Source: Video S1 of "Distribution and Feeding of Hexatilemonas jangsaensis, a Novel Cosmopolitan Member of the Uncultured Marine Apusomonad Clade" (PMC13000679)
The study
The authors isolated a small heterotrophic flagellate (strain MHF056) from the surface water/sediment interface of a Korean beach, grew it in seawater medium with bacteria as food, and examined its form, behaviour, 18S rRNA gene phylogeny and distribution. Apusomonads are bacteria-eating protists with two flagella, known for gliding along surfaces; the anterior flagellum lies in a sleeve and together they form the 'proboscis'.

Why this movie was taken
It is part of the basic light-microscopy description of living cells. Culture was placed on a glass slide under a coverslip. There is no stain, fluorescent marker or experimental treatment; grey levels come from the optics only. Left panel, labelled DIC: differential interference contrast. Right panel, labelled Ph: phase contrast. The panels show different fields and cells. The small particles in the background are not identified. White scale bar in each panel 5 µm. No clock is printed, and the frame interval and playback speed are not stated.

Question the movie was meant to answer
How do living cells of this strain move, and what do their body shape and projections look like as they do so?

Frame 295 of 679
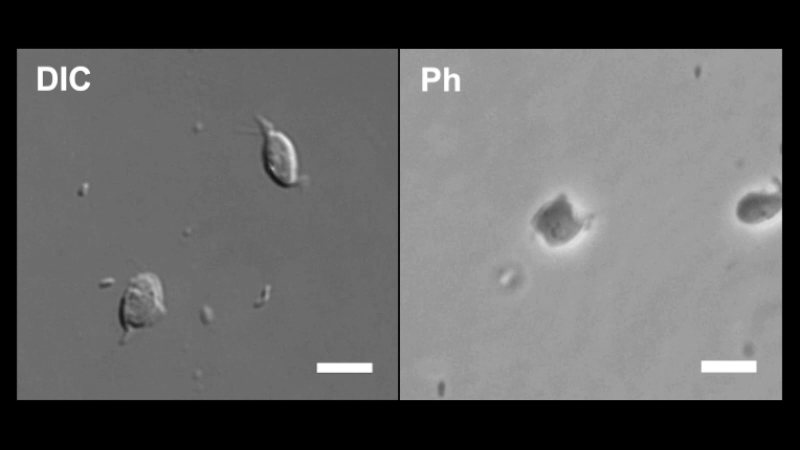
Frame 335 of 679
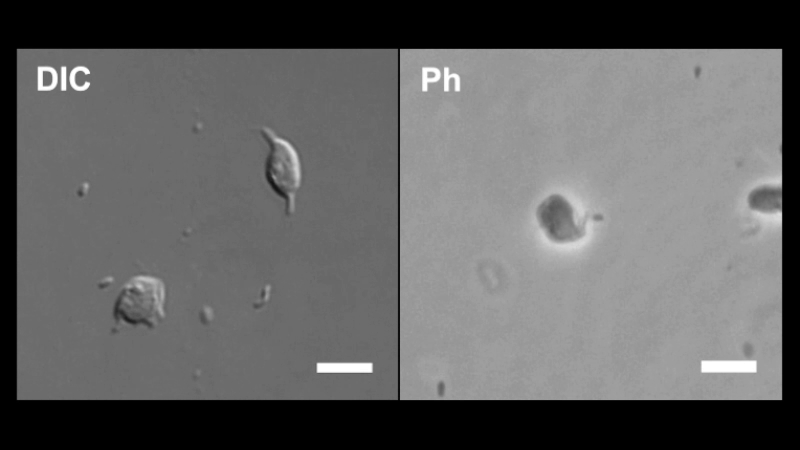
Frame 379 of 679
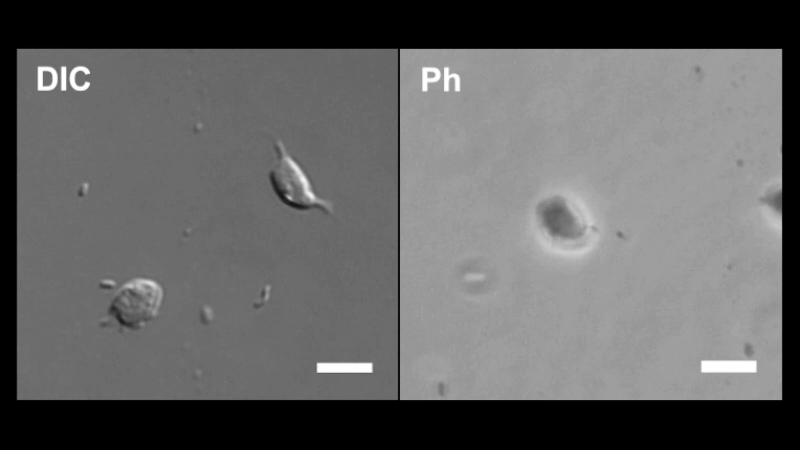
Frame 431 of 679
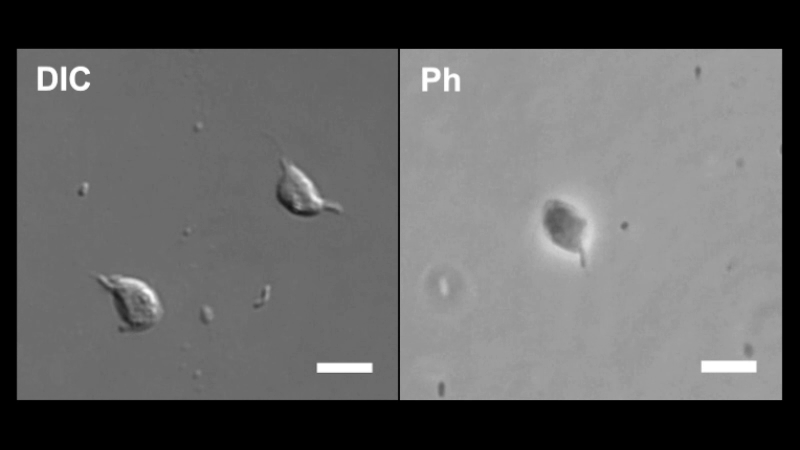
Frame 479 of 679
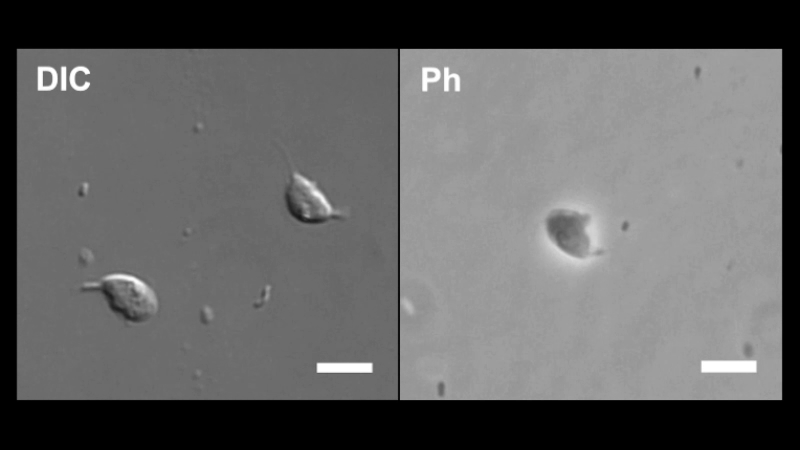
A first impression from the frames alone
The proboscis dislodges particles that had long been stationary, probably stuck to the glass. Seen: the phase-contrast particle barely moves for about 300 frames, then is displaced about 2.5 microns when the proboscis reaches it (330-369), shifts again by 407 and stays fixed to the end. The DIC rod likewise stays in place from about 136 to 388, then tilts and swings with the proboscis after the cell turns onto it, and is lost from it late in the 431-479 interval. Long immobility, a jump at contact and renewed immobility suggest surface attachment broken by force. Inference: the proboscis may pry attached bacteria off surfaces, a useful step for a grazer at a sediment interface, with ingestion as a separate later step. The notes recorded pushing and loss, but not that both objects were immobile beforehand.

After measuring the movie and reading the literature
Beating proboscis nudges loosely held bacteria-sized particles
Two bacterium-sized particles beside two gliding cells were shifted or swung around while the beating snout worked next to them, but both had already crept or pivoted before visible snout contact, so prying firmly stuck bacteria off the glass is not shown.

The claim that the proboscis pries long-stuck bacteria off the glass needs both objects to be immobile beforehand. That test came out against it for 2 of 2 particles, though neither moved freely throughout. A test of adhesion strength, full-rate timing and a numeric phase-panel reference are missing.

Hexatilemonas is a gliding grazer whose anterior flagellum and sleeve form a beating proboscis. In the phase panel, a particle near the cell front holds place for about 160 frames while its axis turns. It then creeps about 0.75 um by frame 281, and about 1.5 um by 313, as the cell margin advances. The proboscis lies against it from about 291. Four steps follow: 0.4 um with the proboscis adjacent, 1.4 and 1.35 um with its tip seen at the particle, and 1.3 um with a visible gap. Thus 2 of 4 steps are clearly timed to contact. The particle is still between the early steps and is confined again after 417, which speaks for some sticking.

In the DIC panel, the rod appears between frames 131 and 133. In 133-231 it pivots and hops, with patch correlation 0.79 against 0.97-0.98 for three stationary objects. In 235-379 it is almost as steady as they are (0.965 against 0.984-0.988), which partly favours the first reader. It swings at 383-401 as the cell turns onto it, before the proboscis arrives. It lies along the proboscis and cell front until 473, is lost at 475-477, and wanders.

The feeding movie does not repeat the effect (0 of 1). One pivoting bacterium beside the proboscis is not freed, though it fluctuates slightly more then. Another rod leaves the cell's back without a visible proboscis.

The best account is incidental pushing and stirring of weakly held particles (about 75%). Firm adhesion broken by force is less likely (about 10%), as is sticking to the cell itself (about 10%). Seen: displacements and earlier mobility. Untested: force, tether, particle identity and any feeding use. This covers two particles at two cells, not the species.

The passages read in the source paper do not report it; they describe proboscis sweeping and pseudopodial capture of attached bacteria. Sweeping proboscis contact with food is established in the unrelated Rhynchomonas (PMC13741200). What remains is a small description. Full-rate filming with bacteria of graded adhesion would settle it.

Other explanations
1) Proboscis breaks firm adhesion to glass (the claim). About 10%. For: 2 of 4 phase steps at contact, stillness between steps, rod nearly quiet in 235-379. Against: 2 of 2 particles moved before visible contact; the one S2 bacterium beside the proboscis was not released.
2) Particle stuck to the cell (coat, filopodium or proboscis) and carried until released. About 10%. For: phase particle follows the cell edge at 193-313; rod stays with the proboscis and front margin for about 70 frames. Against: rod was clear of the cell before 383.
3) Self-movement or diffusion alone. About 5%. For: step with a gap, free pivoting, rod loss in S2 without a visible proboscis. Against: timing of the 331-353 steps. The acroneme, too thin to see reliably, could give unseen contact.
4) Drift, focus or splice as the cause. Rejected: shift SD of three stationary DIC objects is at most 0.06 um. There is no equivalent number for the phase panel; the fixed background mark there looks unmoved by eye. The rod's arrival at 131-133 may be settling or a cut.

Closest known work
PMC13741200 (opened, keyword passages) is nearest: Rhynchomonas, an unrelated kinetoplastid, creeps with its proboscis sweeping up and down until it encounters food cells, which are engulfed or rejected (citing Boenigk and Arndt 2000). Same: sweeping proboscis contact with food. Different: its proboscis contains the cytopharynx, and no displacement was measured in the passages read. PMC13000679 (opened): same organism and movie, pseudopodial capture, no proboscis displacement. PMC12423646 (opened, keyword search): no match. Left as new: only the description of two particles moved next to the proboscis in this species. Torruella et al. 2023, Boenigk and Arndt 2002 and Caron 1987 are cited in opened papers but were not found or read.

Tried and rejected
LoG tracking of the phase particle jumped to the cell at 169 and to the proboscis at 349-351; the early track was redone with a constrained local-extremum tracker to whole-pixel precision, and images were used for 349-353. Moment tracking of phase frames 1-65 locked on the cell, and both phase reference marks failed: discarded, so there is no numeric phase reference. DIC moment angles are noisy even on stationary objects (step rms 2, 10 and 13 deg against 20 deg for the rod), so the rotation claim rests on patch correlation and the picture strip. Tracking of the S2 rod failed (12 of 32 frames); described by eye. No single outlying cut was found. Eight literature searches found no paper on proboscis detachment of bacteria; open-access coverage of protistology is thin.

